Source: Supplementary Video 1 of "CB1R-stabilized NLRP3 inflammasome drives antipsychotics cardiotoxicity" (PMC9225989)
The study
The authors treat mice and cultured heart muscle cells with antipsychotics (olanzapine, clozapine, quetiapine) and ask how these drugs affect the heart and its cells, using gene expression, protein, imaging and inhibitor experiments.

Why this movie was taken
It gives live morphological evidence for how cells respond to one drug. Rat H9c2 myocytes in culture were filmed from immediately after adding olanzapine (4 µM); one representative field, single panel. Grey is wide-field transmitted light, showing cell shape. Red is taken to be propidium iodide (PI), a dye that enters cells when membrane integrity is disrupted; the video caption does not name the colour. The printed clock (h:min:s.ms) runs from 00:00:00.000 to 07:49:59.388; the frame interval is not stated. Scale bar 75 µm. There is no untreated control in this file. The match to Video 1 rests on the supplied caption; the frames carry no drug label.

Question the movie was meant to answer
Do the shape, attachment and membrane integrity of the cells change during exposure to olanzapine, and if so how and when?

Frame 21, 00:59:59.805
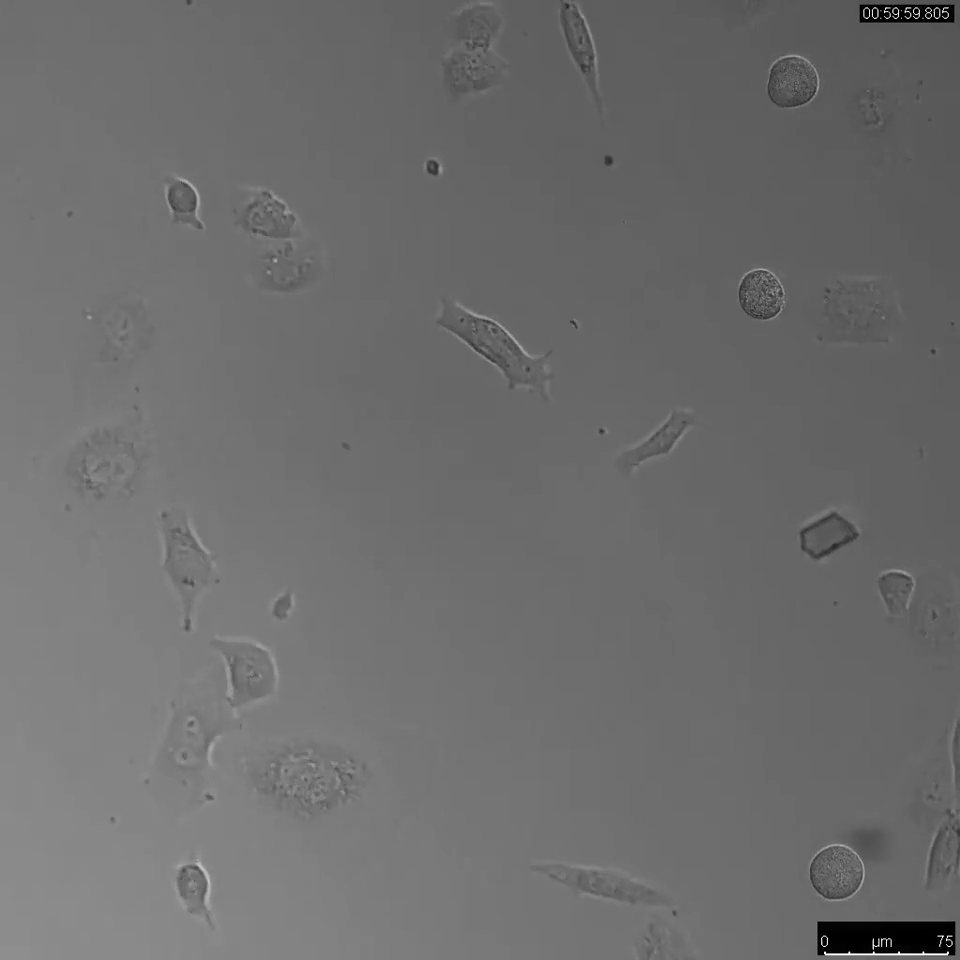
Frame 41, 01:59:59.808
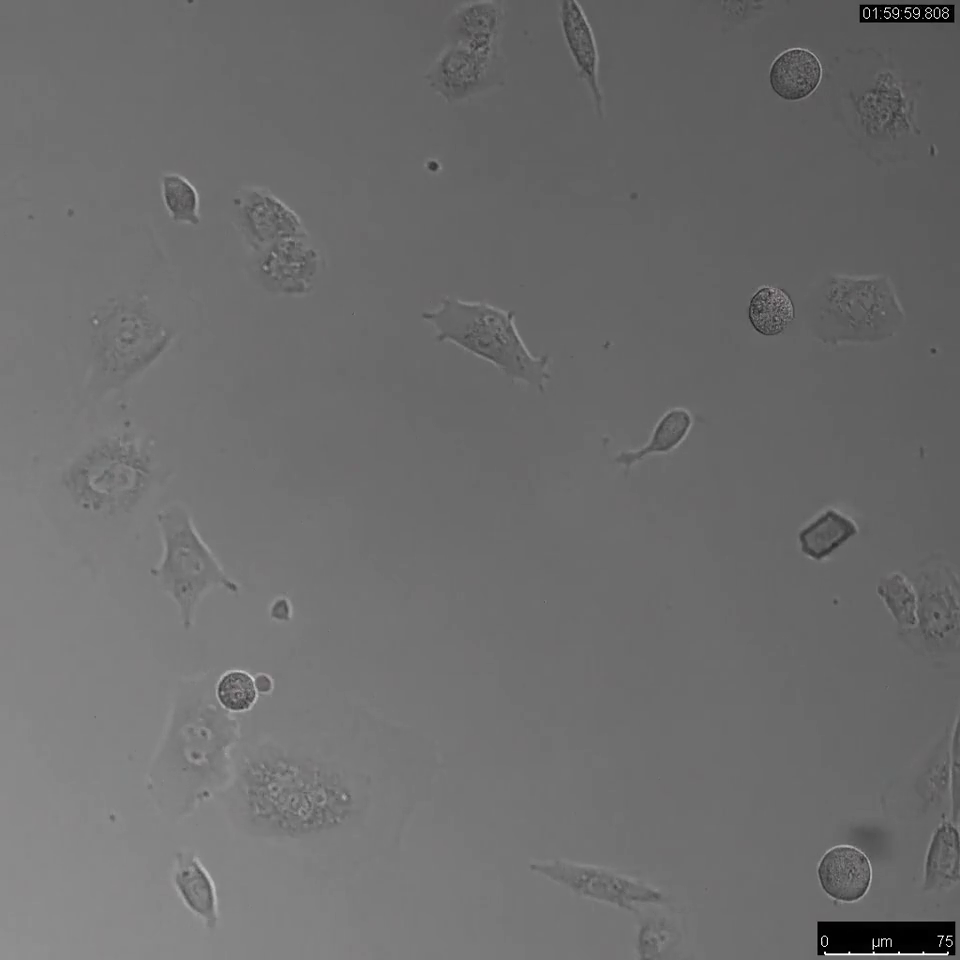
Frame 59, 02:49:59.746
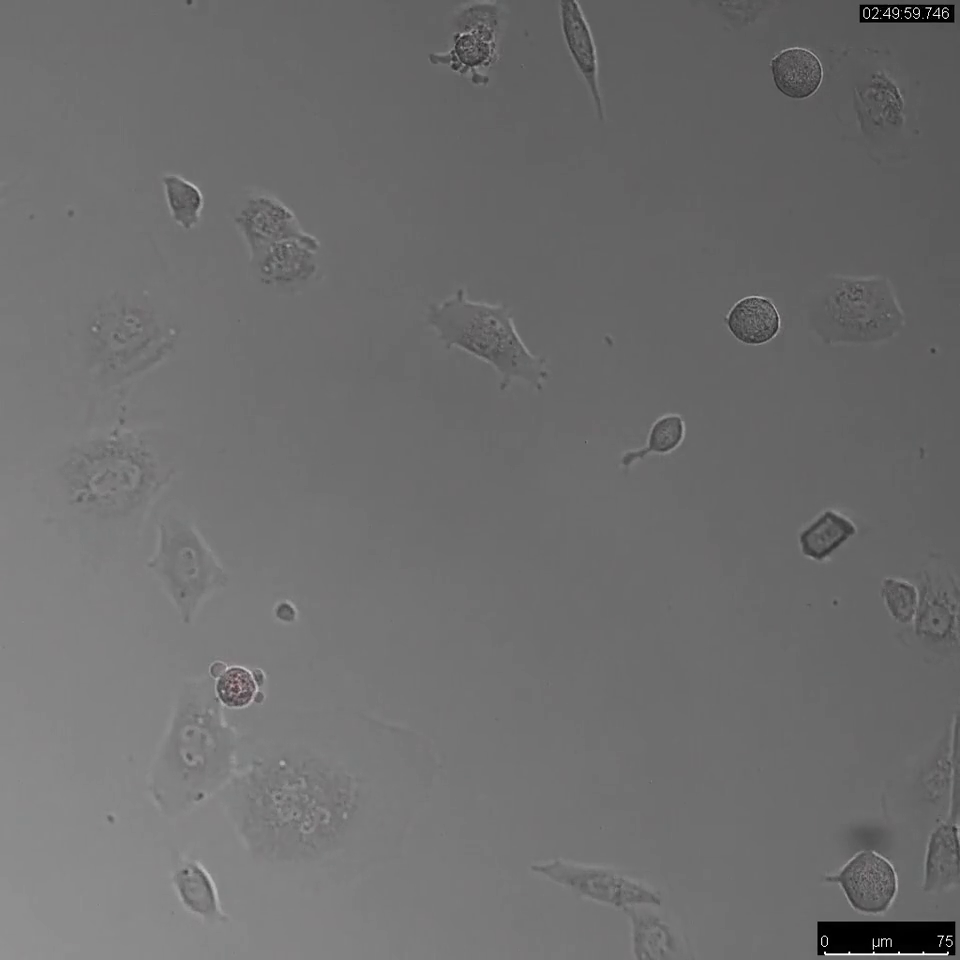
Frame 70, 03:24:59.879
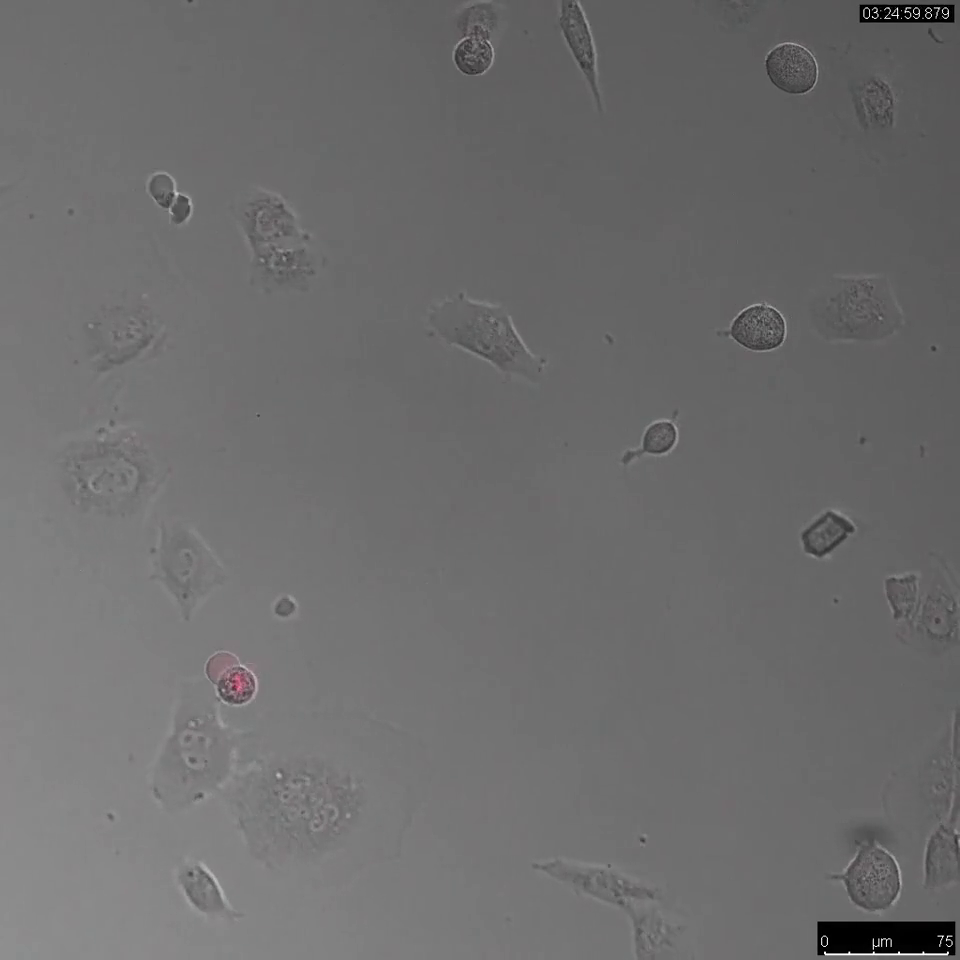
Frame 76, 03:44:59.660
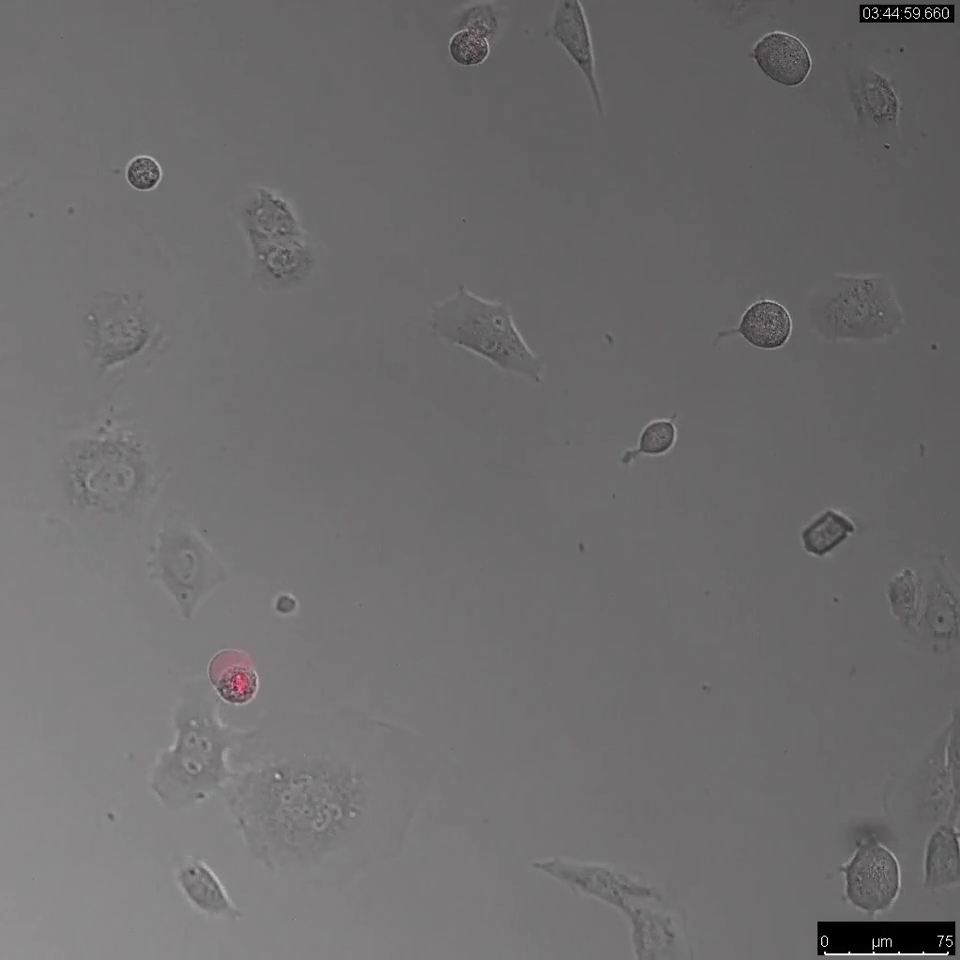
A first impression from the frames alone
Blebbing or bulging, not smooth rounding, seems to separate cells that later take up PI from those that do not. Seen: all five clearly PI-positive cells blebbed, bulged or violently collapsed before clear PI. Cells that only became smooth spheres (upper-right, lower-right, the rounded neighbour of the first dead cell and the two late rounders) stayed PI-negative to the end, and one respread. The mid-right cell stayed PI-negative for hours as a sphere and leaked only after its bleb-ringed collapse. Inference: there may be two processes, reversible loss of spreading and a separate cortical failure that precedes permeabilisation. The notes treat rounding and collapse as one continuum.

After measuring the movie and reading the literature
Bulging precedes dye entry; smooth rounding can reverse
In two short films without untreated controls, all 10 cells that took up the death dye had bulged beforehand and none of 7 cells that only rounded smoothly took it up, but at least 4 bulging cells also stayed dye-free, so bulging comes before leakage without reliably predicting it.

What could not be tested comes first. There is no untreated film and no inhibitor film, so neither drug cause nor mechanism can be judged. The one statistical contrast is fragile: bulgers were positive in 5 of 7 and smooth cells in 0 of 5 (P=0.028), but leaving out two smooth cells watched for about an hour or less gives 5 of 7 against 0 of 3 (P=0.17). Scoring was by eye; an automatic outline measure did not separate the groups.

What is seen is an order of events. In the olanzapine film five cells became clearly red, and all five had bulged, blebbed or collapsed first. In the clozapine film the same held for five of five. The teardrop looked like an exception until its single bulging image was found, a warning that 5-minute sampling hides blebs.

The converse fails. Four of 15 bulging cells were dark at the end, one after more than five hours, and a fifth, the top cell, was only doubtfully red. The delay from bulge to dye ranged from 5 minutes or less to about three hours. So bulging precedes leakage in 10 of 10 cells, but does not sort cells into those that will leak and those that will not within the film.

Smooth rounding can be reversible: three cells in two films flattened again. But the mid-right and top cells first rounded smoothly and later collapsed with blebs. A cell can do both, so these are not two exclusive fates. Mitosis, loose attachment and handling remain open for the early spheres, one of which was round at time zero. 'Cortical failure' is untested.

The paper reports bubble-like protrusions followed by PI uptake, and Fig. 1o shows these cells. It counts a cell as pyroptotic only when both are present, so it does not ask whether one predicts the other. Its own Fig. 1o arrows a clozapine cell that never turns red, and Fig. 3r seems to show round cells spreading again under clozapine plus AM 281. Fig. 3q,r cannot give the order, since the cells are already red in the first panel.

Outside it, quantitative-phase imaging already separates rounding from blebbing and places blebbing before rupture. What is left is a small new instance and a caution against equating detachment with death.

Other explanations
1. One continuum seen at different times (about 40% as part-explanation). For: the smooth-only group is short-followed; upper-left needed 3 h after bulging; mid-right and top went from smooth to collapse; P=0.17 after excluding short follow-up. Against: 3 respreaders; lower-right intact over 7 h.
2. Apoptosis with secondary necrosis rather than pyroptosis (about 45%). For: blebs, quiet shrunken sphere, late PI. Against: clear balloons and swelling; the paper reports only mild apoptosis.
3. Mitotic rounding or failed division for early spheres (about 35%). For: large even spheres, about two nucleus-like bodies in the clozapine respreader. Against: no plate or division seen; lower-right rounds within 5 min.
4. Handling or incomplete attachment (about 30%). For: early onset; the clozapine sphere, and two more in Fig. 3r, are round at time 0. Against: late smooth rounders.
5. Scoring artefact (about 20%): teardrop's bulge occupies one unique image, so a missed bleb could move a cell between groups; eye scoring was not confirmed by solidity.

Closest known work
PMC9225989 (source, opened): same films; protrusions then PI reported. 
Nearest outside paper, PMC6994697 (opened), quantitative phase, PI and caspase-3/7 in prostate lines: blebbing followed by rupture, PI delayed after caspase, and rounding/detachment before blebbing present or absent by treatment, so rounding is already separable from blebbing. Differs: other cells and drugs; no recovery of rounded cells in passages read. 
PMC8748731 (abstract only): some cells survive gasdermin pores. PMC12384366 (abstract only): apoptotic blebbing versus necrotic rupture. 
Left as new: only the H9c2/antipsychotic instance, namely 3 respreading smooth cells and 4 of 15 bulgers staying dark. Searches 28-30 and 36-38 found no such comparison.

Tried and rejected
Teardrop as a smooth-to-PI counterexample: coarse frames suggested it, f123 shows a bulge; rejected. First PI ROIs missed moved cells; replaced. Solidity scoring first failed on memory, then ran and did not separate the groups cleanly. The clozapine second-right-cell ROI jumps to 39 at f156-158 because the red neighbour shifts into it (the cell itself is dark by eye), so that negative rests on viewing; the ROI of the clozapine teardrop-shaped smooth cell (8-10 at f92-112, 2.0 at f158) also borders a red cell. The peak search missed the spindle cell, later measured at 19.9 at f158. A main-movie lower-left ROI read 12 at f68, next to the red balloon of the first cell, taken as spill-over.

